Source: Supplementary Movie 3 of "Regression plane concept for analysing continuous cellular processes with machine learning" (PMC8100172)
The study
The authors present software that places each imaged cell at a position on a 2D plane, learned from cells placed there by an expert. One test uses Drosophila blood cells (hemocytes). Early third-instar larvae were wounded with an insect pin as immune induction; circulating cells were isolated 12 h later and cultured ex vivo at 25 °C.

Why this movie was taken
It follows one hemocyte as an example. Larvae carry eaterGFP, a plasmatocyte marker (presumably shown green), and MSNF9MOmCherry, a lamellocyte marker (presumably red). Plasmatocytes are phagocytic; lamellocytes are large and flat. After a title card, the left panel shows the microscopy image with its frame number (axes probably pixels) and the right panel shows the cell's predicted position and path on the plane (unit square, trained on morphology and reporter expression). Sequences have 15 frames, 2 h apart (60× objective); paths between frames are interpolated. No scale bar is seen in the frames provided.

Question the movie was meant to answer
How do this cell's morphology, reporter signals and position on the plane behave over time?

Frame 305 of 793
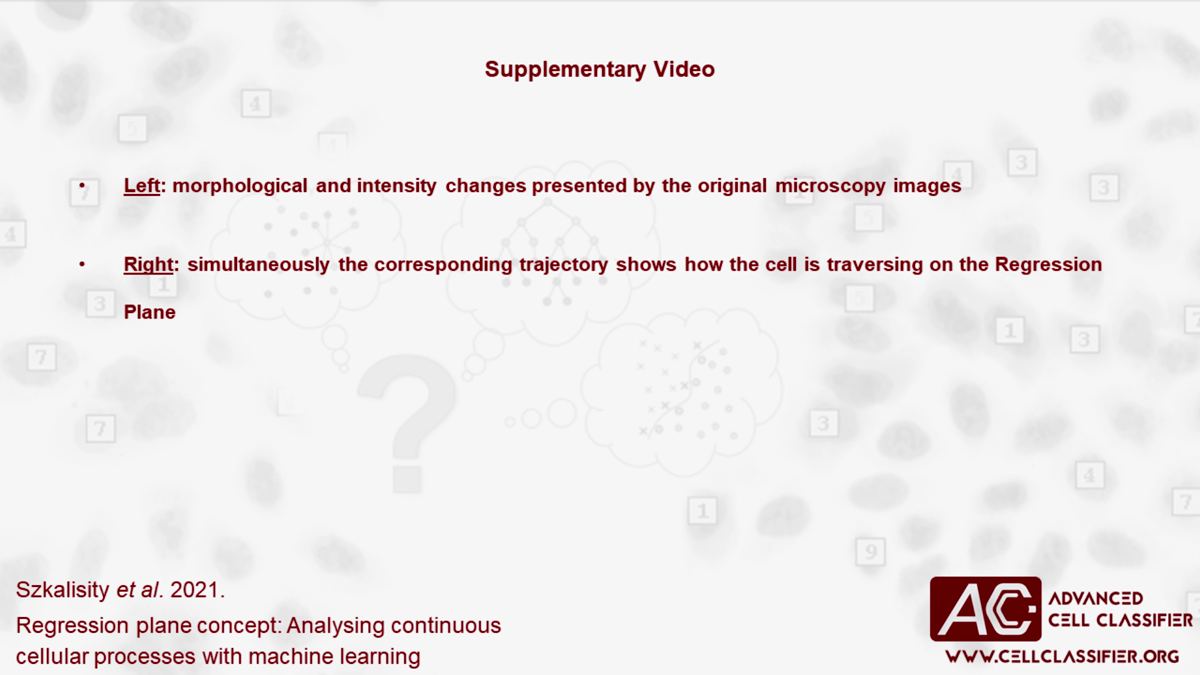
Drosophila hemocytes are the larva's circulating immune cells, and this experiment follows one as it changes identity after wounding. The opening card names the event: a plasmatocyte differentiating into a type II lamellocyte. Most larval hemocytes are plasmatocytes, small round phagocytes that engulf microbes and dying cells. Eater, a receptor for bacteria that also helps these cells adhere, marks this fate, so eaterGFP reports an active plasmatocyte program. Lamellocytes are normally rare, but wasp parasitism or wounding induces these large, flat cells, which wrap objects too big to engulf. MSNF9MOmCherry is driven by an enhancer of misshapen, a kinase gene in the JNK cascade, and reports the lamellocyte program [PMC2713827].

In wasp-infected larvae carrying this reporter pair, GFP is targeted to the nucleus and mCherry is cytoplasmic. There, lamelloblasts lose GFP as they become type I lamellocytes, whereas plasmatocytes gain mCherry, enlarge and keep GFP as they become type II [PMC4945071]. The card therefore predicts rising mCherry around a nucleus that stays GFP-positive. Fifteen images 2 h apart span about 28 h, long enough to catch such a change, in culture without the larva's continuing signals.

The fate on the card is the authors' label. This frame is still text, and the faint nuclei behind it are decoration, so the cell's actual starting state must await the first micrograph.

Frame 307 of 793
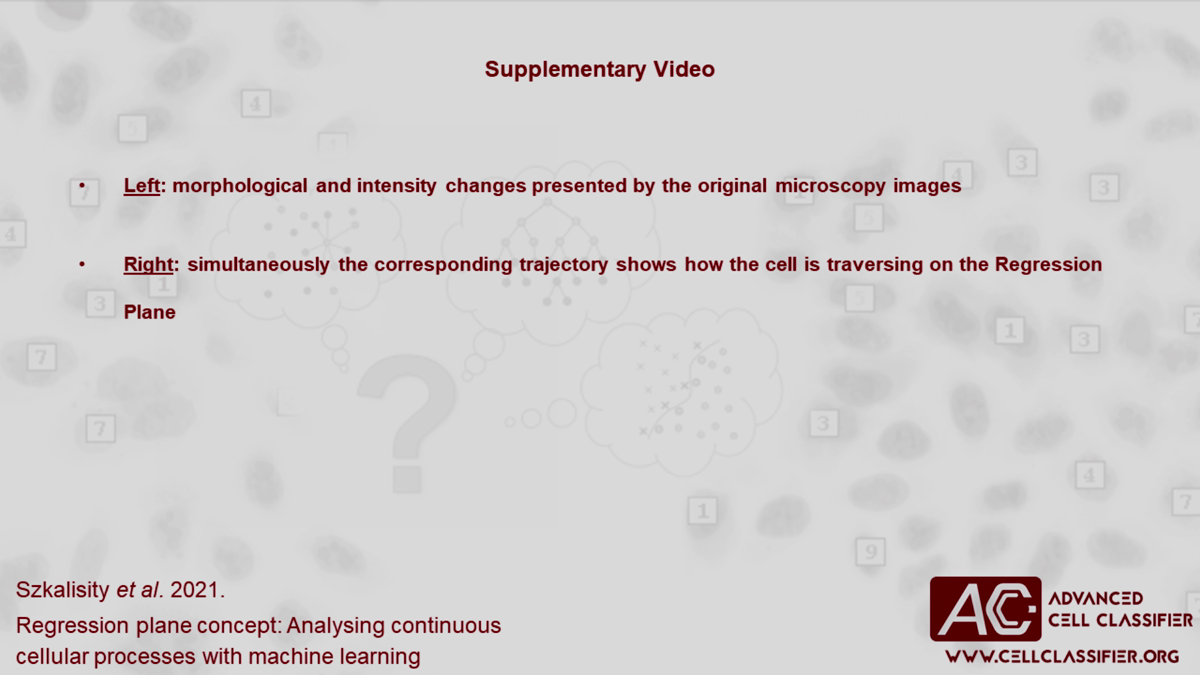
The hemocyte has still not appeared, so this interval says nothing about its fate: the title card is only fading toward the movie, and its dimming carries no biological signal.

When the first micrograph comes, the starting balance of the two reporters will matter as much as any later change. The cell was taken from the larva 12 h after wounding, so signals that induce lamellocytes may already have acted on it. Strong eaterGFP without mCherry in a compact cell would suggest a plasmatocyte not yet visibly converting, whereas both reporters together would suggest an intermediate already under way. mCherry alone in a broad, flat cell would fit a lamellocyte whose conversion, if it began as a plasmatocyte, was finished before imaging. Spreading alone would be weak evidence, because plasmatocytes also adhere and flatten on a culture surface.

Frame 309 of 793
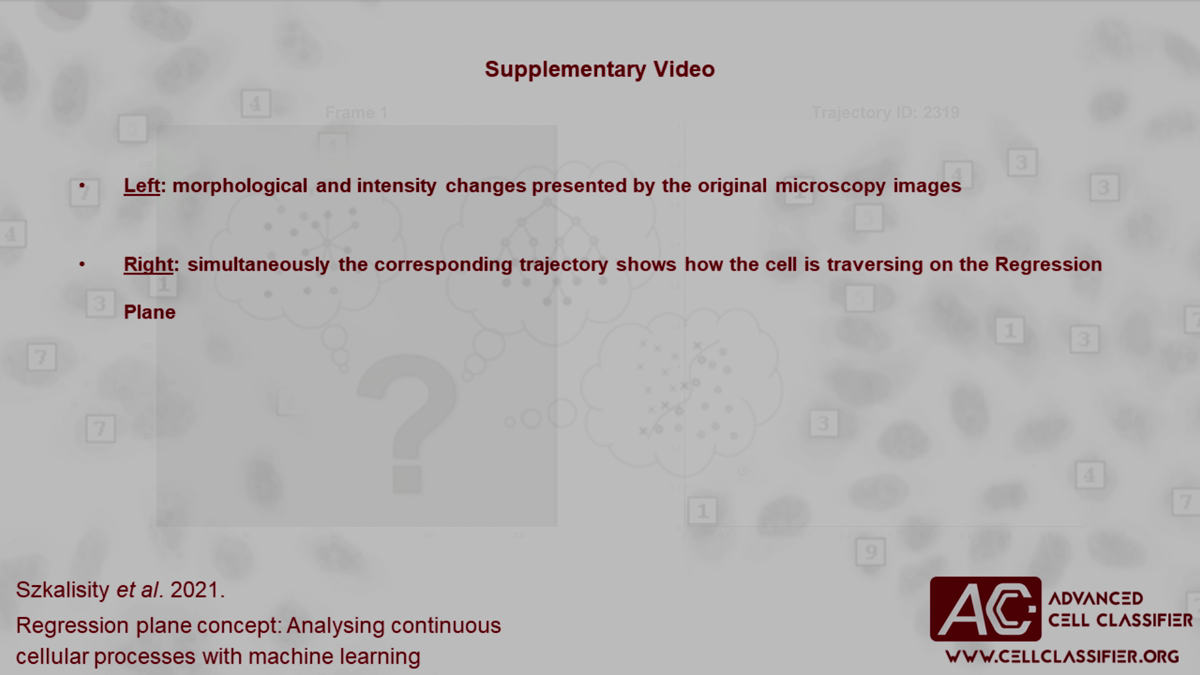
The hemocyte still cannot be read: the first micrograph, labelled Frame 1, is only beginning to show through the title card as a faint dark square. No cell outline or reporter signal can be separated from the card, so its starting fate remains open.

Frame 1 is the start of the imaging series, not of the immune response. The cell spent 12 h in a wounded larva before isolation, so any mCherry in this first image could have been made in the animal rather than in culture. The later images will be more informative about conversion itself: rising mCherry would mean the lamellocyte enhancer is driving new reporter faster than it is lost, whereas a steady signal could be either continued expression or stable protein left over. With 2 h between images, gradual reporter changes should be resolved, but rapid membrane ruffling and retraction will be missed.

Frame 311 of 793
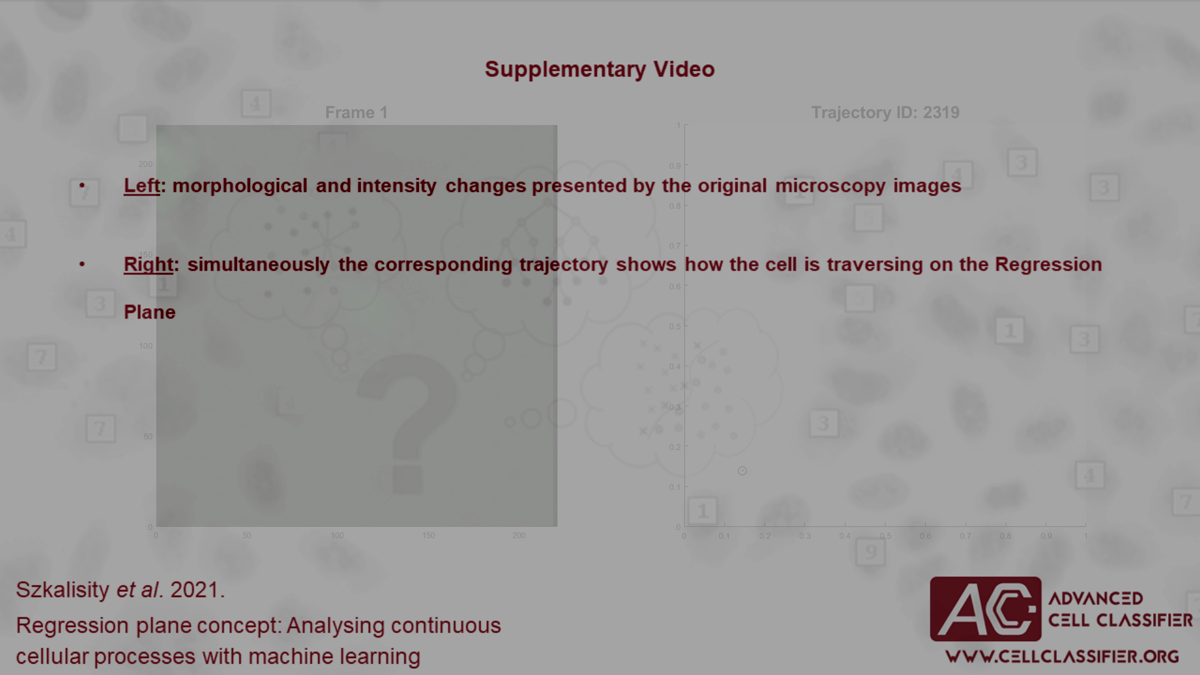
The hemocyte probably enters the series with its plasmatocyte program active, or only recently shut down. As Frame 1 shows through the card, a faint eaterGFP patch emerges near the middle of the micrograph and another at its edge, probably the followed cell and a neighbour. Their brightening is the card dissolving, not new expression.

GFP in this first image means that eater was transcribed in the larva or soon after isolation, but the stable protein cannot show whether the promoter is still on. No mCherry can be distinguished yet. This does not exclude an intermediate, because weak lamellocyte reporter would be lost under the overlay, and the cell edges are too vague to judge spreading.

A faint mark near the lower-left corner of the plane may be the cell's predicted starting position. Its biological meaning is unclear until the path can be compared with the cell's reporters and shape.

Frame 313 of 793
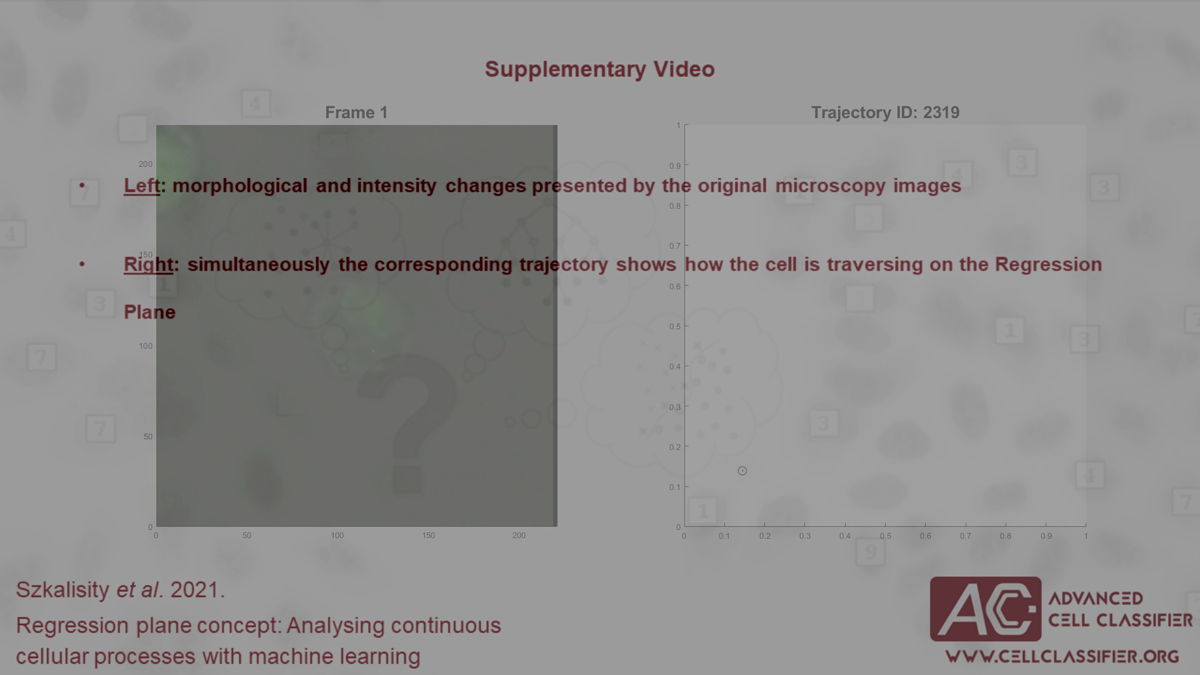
The followed hemocyte, probably the one near the middle, carries less eaterGFP signal than its neighbour at the edge of the field. Both cells are still in Frame 1, so their stronger signals come from the card dissolving, and no culture time has passed. The difference between them can be compared because they share one image and much the same overlay. The dimmer cell may make less eater reporter, or may have begun to lose it after the wound. Because this GFP is targeted to the nucleus [PMC4945071], a flatter nucleus, or one slightly out of focus, could also look dimmer. Hemocytes also vary in eater level without changing fate, so one image cannot separate these.

No mCherry is distinguishable yet, so a lamellocyte program has no support so far, although the overlay could still hide a weak signal. The open circle on the plane is now clear, at about 0.14 on both axes, and is very probably the cell's predicted starting state. That gives a baseline, but this cell alone cannot yet say what the position means in terms of fate.

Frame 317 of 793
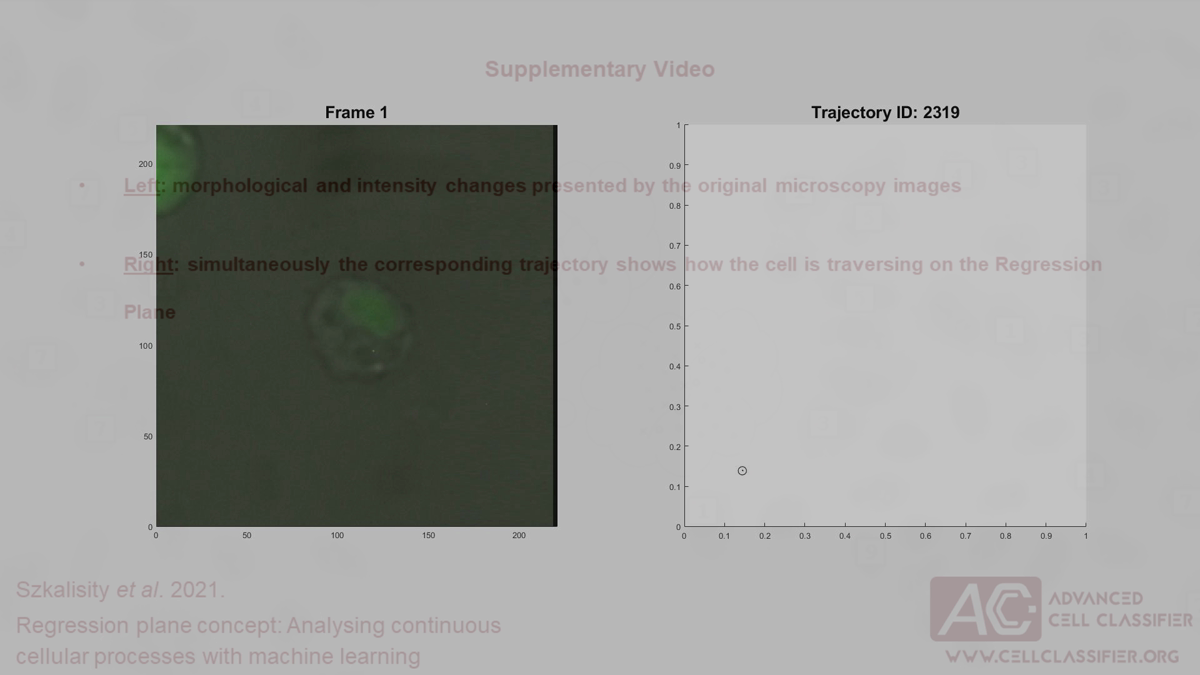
The followed hemocyte starts the series looking like a plasmatocyte, as the opening card called it. It is compact and nearly round, with eaterGFP and no distinguishable mCherry as the card clears. This is still Frame 1, so the cell itself has not changed. Only thin overlay remains, so strong mCherry is now unlikely, although a weak lamellocyte signal could be missed.

eaterGFP fills only an oval patch on one side of the cell, so the patch noted earlier was not the whole cell. The patch is very probably the nucleus, because eaterGFP in this reporter pair carries a nuclear localization signal [PMC4945071]. The nucleus sits off-centre, and rounded, vacuole-like compartments occupy much of the remaining cytoplasm. Those would fit phagosomes or lysosomes in a phagocyte, but vacuolation can also reflect culture stress.

The compact outline gives little support to flattening as the reason this nucleus is dimmer than the neighbour's signal, though the cell's height is unknown. The low corner of the plane therefore goes with a small, eaterGFP-positive state.

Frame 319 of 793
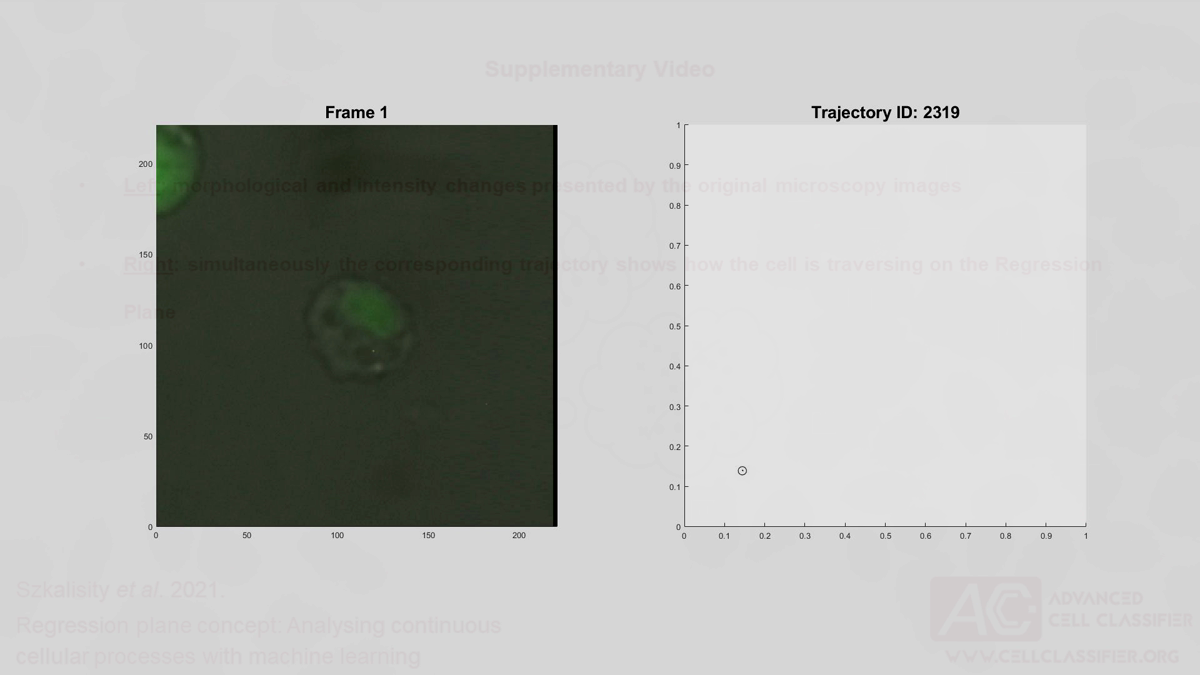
The followed hemocyte has not changed. It is still in Frame 1, and only the overlay has cleared further, but its starting plasmatocyte-like state is now better supported. The cell margin is nearly round with slight unevenness and no broad, thin skirt, so it is not yet spread like a lamellocyte. No mCherry can be made out in the cell body. The pinpoint near its lower edge is too small and sharp to count as reporter, and a similar speck lies in the empty background, so it is probably a camera artefact.

The smooth oval patch, very probably the nucleus, holds the eaterGFP, and the rounded compartments beside it stand out as dark bodies in the unlabelled cytoplasm. Their darkness does not show that they exclude reporter, because nuclear-targeted GFP would be scarce around them anyway. In the neighbour, GFP extends across most of the visible part of the cell. Its nucleus may fill that part, or some GFP may have leaked into its cytosol, so the two cells may differ in where GFP is held as well as in how much they make.

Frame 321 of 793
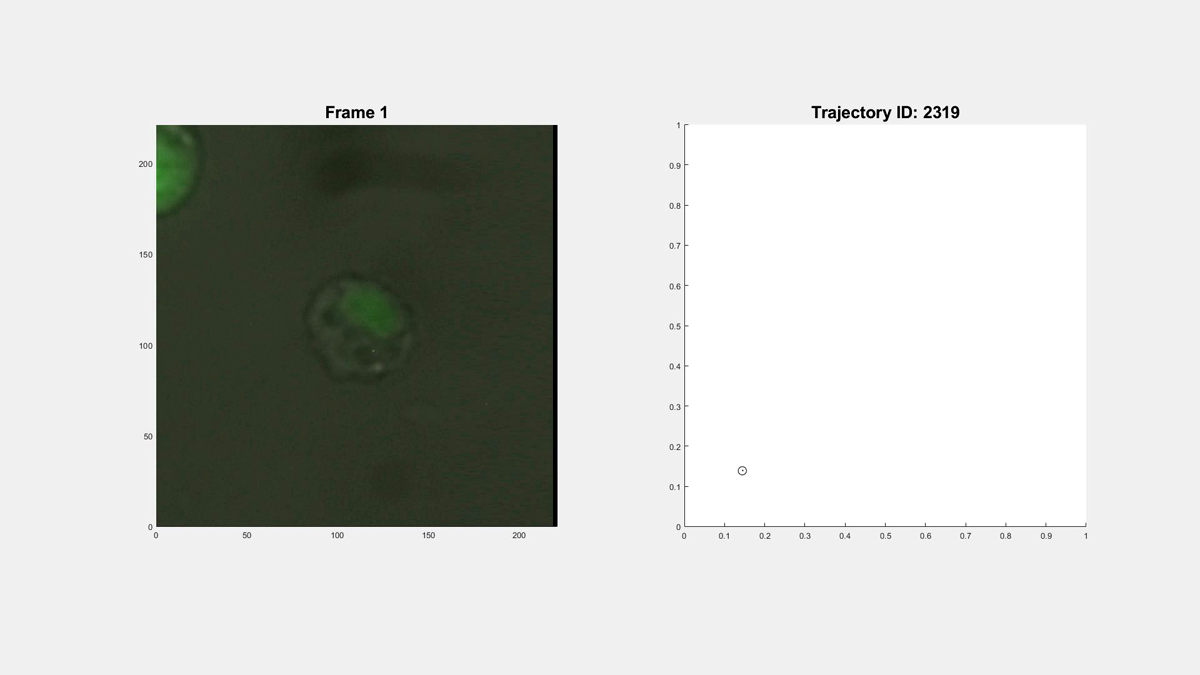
The hemocyte has not changed: this is still Frame 1, but the overlay is now gone, giving a clean baseline for the culture series. The cell is compact and vacuolated, with eaterGFP confined to its oval patch and no mCherry above the background haze. The earlier caution that the title card could be hiding a lamellocyte signal can be dropped. Any misshapen-enhancer activity is below what this display shows, so about 12 h after wounding, plus handling time, the cell has not visibly begun the lamellocyte program.

That does not make it uncommitted. mCherry must be transcribed, translated and matured before it glows, so an enhancer switched on shortly before imaging could still be dark. If this cell is going to convert, later images should show mCherry appearing while inherited GFP is still present. Its predicted position, near 0.14 on both axes, is where that path would begin.

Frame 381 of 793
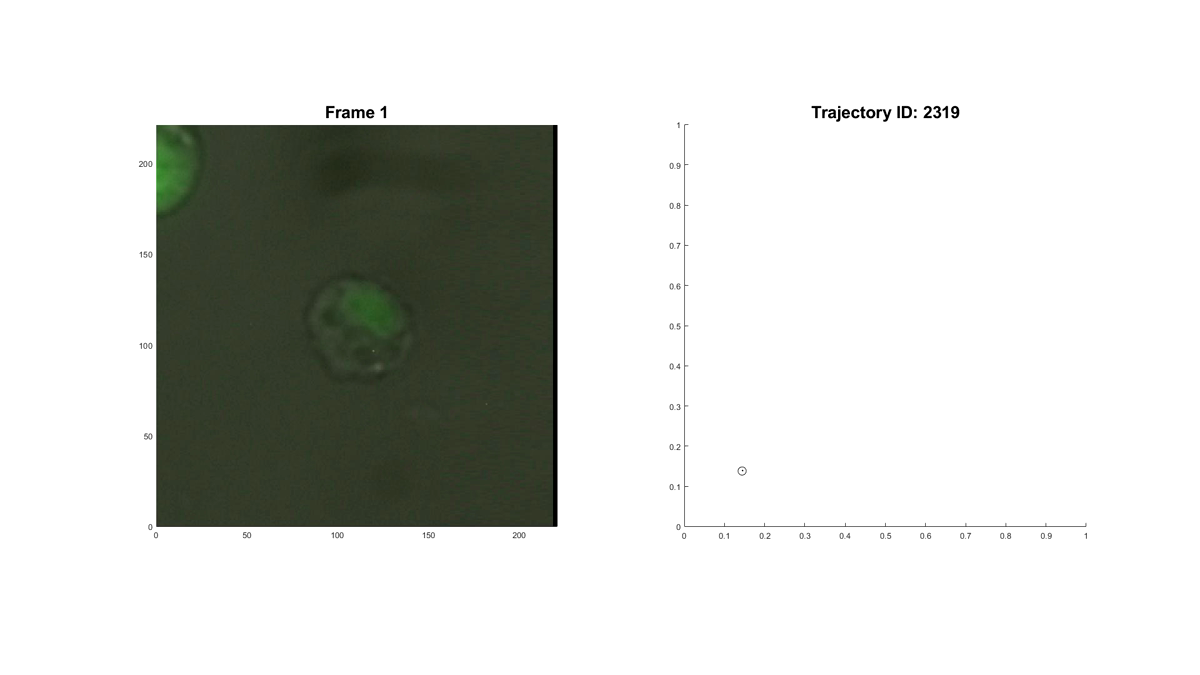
The hemocyte has not advanced in culture time. The movie is holding Frame 1, so the compact, vacuolated cell with its eaterGFP patch and no visible mCherry is the same single observation as before. Its unchanged place on the plane, near 0.14 on both axes, simply reflects the same image and is not evidence that its fate is stable.

The hold does not show whether the plasmatocyte program is being maintained or the rounded compartments are persisting. Only the next micrograph, 2 h later, can begin to test that. Compartments that shrink or move would fit active phagosome and lysosome traffic, whereas continued swelling would lean toward culture stress.

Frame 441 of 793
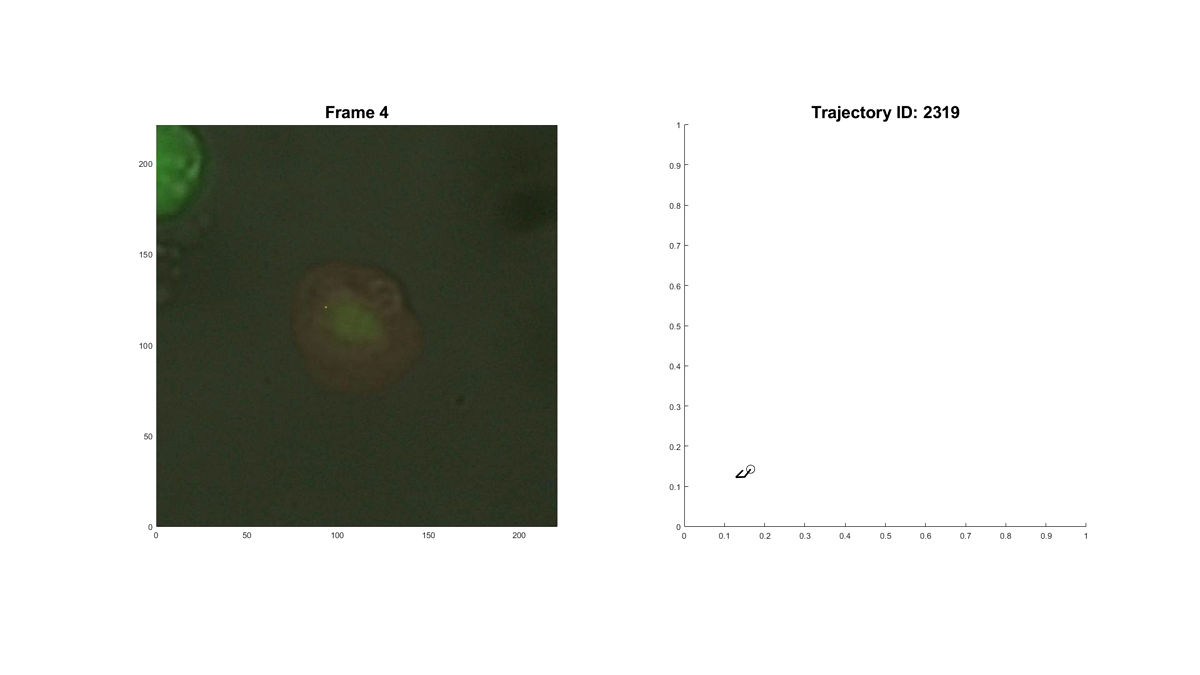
The hemocyte has become a double-positive cell, apparently switching on its lamellocyte program while plasmatocyte reporter remains. Through Frame 3 no mCherry is distinguishable; by Frame 4, about 6 h into the series, it extends to the cell margin around the eaterGFP-positive nucleus, which now lies near the centre. The signal crossed detection within one 2 h interval, and its smoother appearance is display blending. The neighbour stays GFP-positive without visible mCherry, arguing against a field-wide imaging shift. Since mCherry needs time to be made and mature, the misshapen enhancer probably became active earlier. Nuclear GFP shows no clear drop, but it may be inherited protein.

The large vacuole-like compartments give way to finer ones by Frame 2, fitting active organelle traffic. By Frame 4 the cell has broadened by about a fifth in diameter, and its dark rim and most compartments have become indistinct. The neighbour's edge and nearby debris stay sharp, so a field-wide focus shift is unlikely, and the cell has probably thinned as it spread. Its predicted position first dips, then rises only to about 0.16, 0.14, so the plane registers little change despite the new reporter.

